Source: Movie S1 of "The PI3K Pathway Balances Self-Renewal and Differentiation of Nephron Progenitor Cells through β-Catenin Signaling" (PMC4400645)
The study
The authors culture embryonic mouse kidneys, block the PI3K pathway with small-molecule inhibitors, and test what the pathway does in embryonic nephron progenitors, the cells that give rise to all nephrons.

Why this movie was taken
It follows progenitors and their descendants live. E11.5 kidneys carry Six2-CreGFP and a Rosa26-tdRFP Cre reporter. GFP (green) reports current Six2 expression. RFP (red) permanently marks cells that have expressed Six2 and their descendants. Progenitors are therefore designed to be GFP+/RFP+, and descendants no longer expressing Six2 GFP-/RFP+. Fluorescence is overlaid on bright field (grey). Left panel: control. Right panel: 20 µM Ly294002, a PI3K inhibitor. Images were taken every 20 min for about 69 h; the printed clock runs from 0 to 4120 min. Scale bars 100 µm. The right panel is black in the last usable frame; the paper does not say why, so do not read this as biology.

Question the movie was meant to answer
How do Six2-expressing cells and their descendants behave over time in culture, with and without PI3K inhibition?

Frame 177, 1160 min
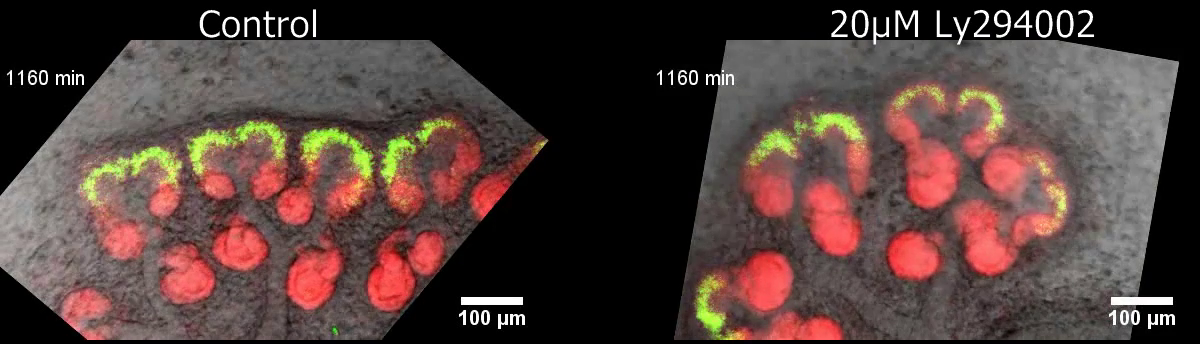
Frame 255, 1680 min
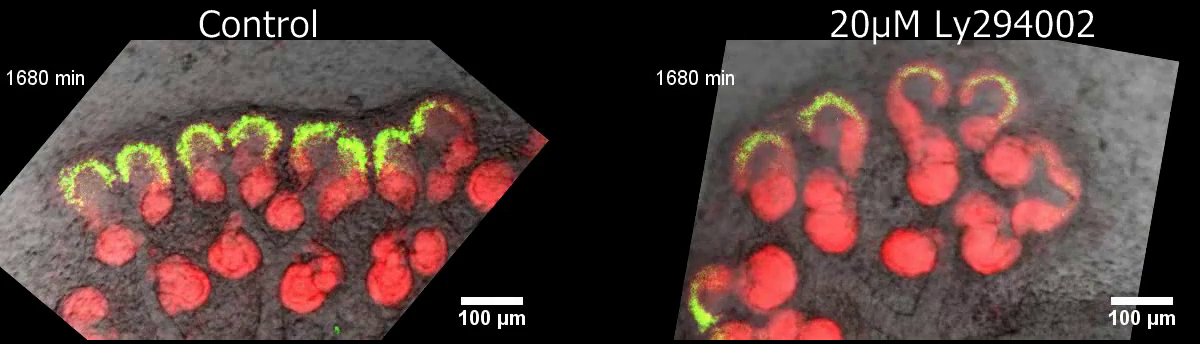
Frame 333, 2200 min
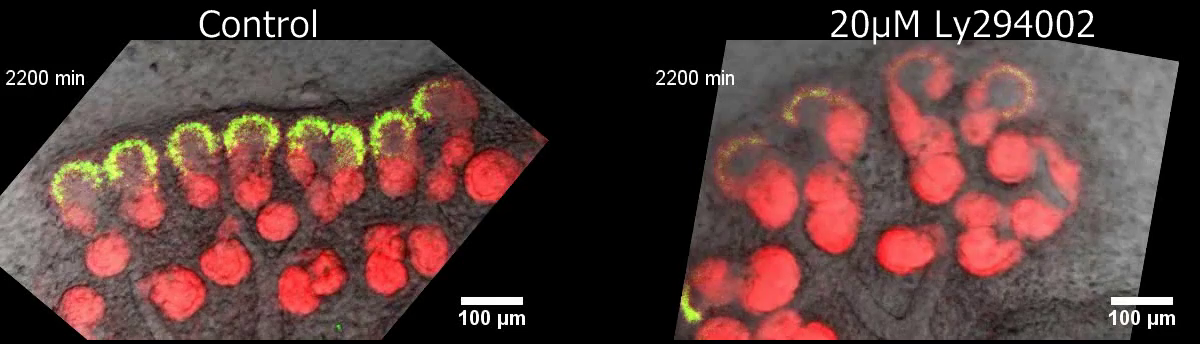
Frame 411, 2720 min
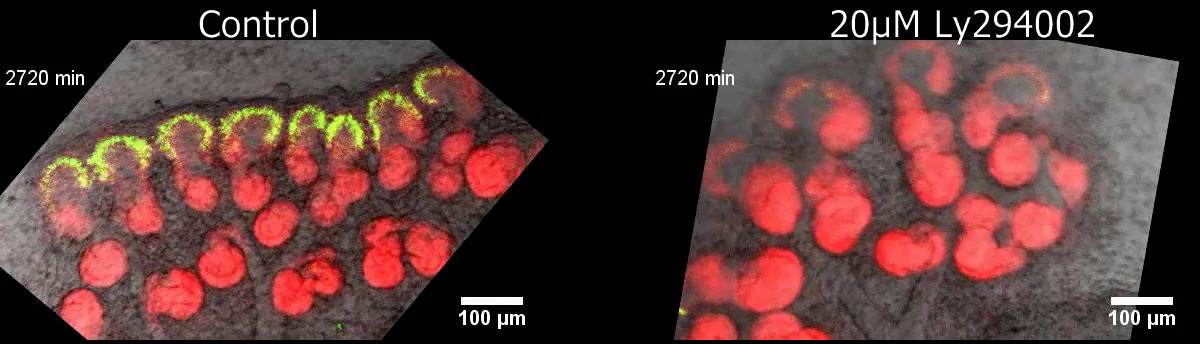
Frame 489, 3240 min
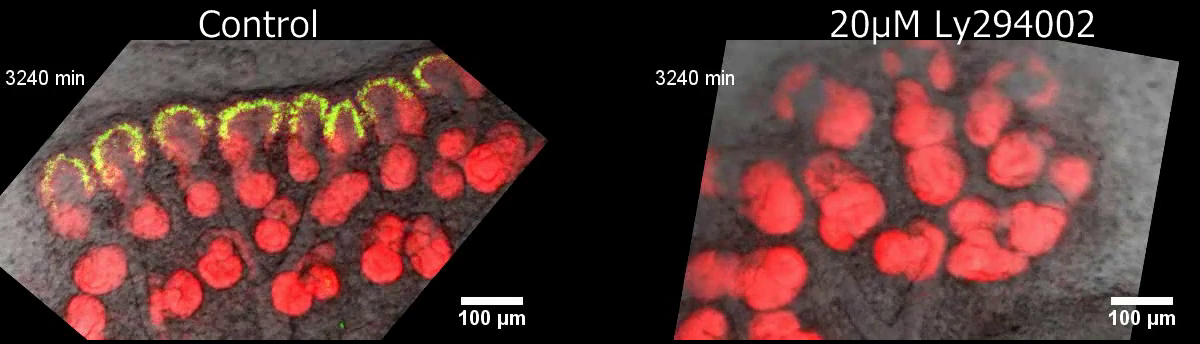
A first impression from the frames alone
A former cap condenses over the outer face of a tip instead of under its flank. Frames: the rightmost arc loses GFP in place, remains as a thickening RFP+ wedge on the tip's outer side, then draws into a smooth round RFP+ body. Control aggregates in view form at the inner ends of caps. Established: nephrons normally start at the underside of the tip, near its junction with the stalk. Inference: progenitors may commit where they stand when renewal signalling is lowered, so normal placement may depend on protection of cells over the tip.

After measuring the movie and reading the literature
Drug-treated kidney progenitors clump outside the branch tip
With PI3K blocked, the progenitor layer at one of six visible kidney branch tips loses its progenitor marker and then rounds up into a compact body on the tip's outer side, in the notch between two new branches, a kind of event the source paper already states and shows in stained tissue.

What could not be tested comes first. The body in question was not stained, sectioned or followed cell by cell, and live imaging gave no depth. Its identity as a nephron is therefore inferred.

In the normal embryonic kidney, nephron progenitors cap each ureteric tip, and nephrons start lower, near the tip's junction with its stalk (established). The first reader saw a treated cap become a round body on the tip's outer side.

That change is real at one of six treated caps in view; none of eight control arcs, judged by eye, did the same. The treated cap is a continuous green-and-red arc until about frame 199. The tip beneath becomes Y-shaped, the arc loses green, and the remaining red band thickens and rounds. Sector GFP fell from 11,380 to 1,540 between frames 177 and 255. Eccentricity fell from 0.90 to 0.55 between frames 349 and 493. Green loss led thickening by about 15 to 20 hours in all 25 analysis settings, though all concern the same tip.

Several measurements cut the other way. The top-right treated cap thinned while going out of focus. A neighbouring red body also brightened, so rising red mass does not prove that cells were added; half-maximum thickness still rose from 27 to 40 pixels. Control cap thickness also fluctuates, so it is shape plus green loss that marks the event. The band shortened and split, so cells did not simply stay put. And the 'outer face' is really the notch between two new branches, close to where an inner flank would be.

Ectopic nephron formation is the best explanation, about 80% likely for this body. In other, fixed kidneys the paper shows JAG1+, LEF1+ and laminin-outlined bodies in the same positions. At 24 hours the treated cap shows ZO1 and beta-catenin foci but little LEF1, so commitment at the time of green loss is not shown here. That normal placement depends on protecting cells over the tip remains untested.

The paper already draws the conclusion from this very movie: cells 'differentiate directly where they are located and form nephron structures at positions around the whole of the ureteric bud tips'. A second inhibitor repeats it. Six2-null kidneys show related premature nephrogenesis around the whole bud. Movies S2 and S3 use another reporter.

What is new is a delay and a rounding measurement at one tip. A preference for notches is weak, because Fig 2G shows bodies on convex faces. The finding is confirmed as seen, and already published.

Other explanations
1. Flank or underside body projected onto the face. For: live imaging was widefield with a CCD camera and gives no depth. Against: the original arc transforms continuously, and the dark tip epithelium separates it from the inner bodies. About 10-15%, not excluded.
2. Normal later-round nephron on the new inner flank of a daughter tip. For: the body is in a bifurcation cleft; control shows small cleft-side red patches at f489-567. Against: 8 of 8 control arcs keep a GFP cap, while here the whole outer band loses it. About 10% as the whole account (this overlaps with the main explanation on position, not on GFP loss).
3. Dying or non-epithelial clump. Against: persists smoothly and enlarges slightly to f601; apoptosis reported mainly around, not in, SIX2+ cells. No death marker in this movie. Under 5%.
4. GFP bleaching or defocus. Against: panel GFP in control 8,063 (f255) -> 6,095 px (f489), treated 2,540 -> 0. Red display brightening inflates red mass but not half-maximum thickness. Under 5% for this tip; defocus does limit other treated tips.

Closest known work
PMC4400645 (source, opened): nearest; same movie, same event class, same interpretation. Left as new: only the single-tip lag and rounding measurement.
PMC8844495 (passages opened): Six2-/- progenitors around the entire bud prematurely form aggregates and vesicles (crediting Self et al. 2006). Same misplaced nephrogenesis; differs in gene loss and fixed sections.
PMC5117151 (passages opened): cites Six2 deletion giving ectopic nephrogenesis and premature depletion; no PI3K.
PMC6281319 (opened): Wnt11 mutants; the returned passage does not describe bodies over tips.
PMC4337611 (not opened, listed): nephron segment patterning, not placement.

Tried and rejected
Early watershed track before about f331 (merges with lower body). Red mass as evidence of cell gain (neighbour brightens too). Single-threshold lag of 19 h (replaced by 15-20 h range). GFP bleaching. Frame splice. Generalising to all treated caps (1 of 6 only). Testing in mmc3/mmc4 (wrong reporter).

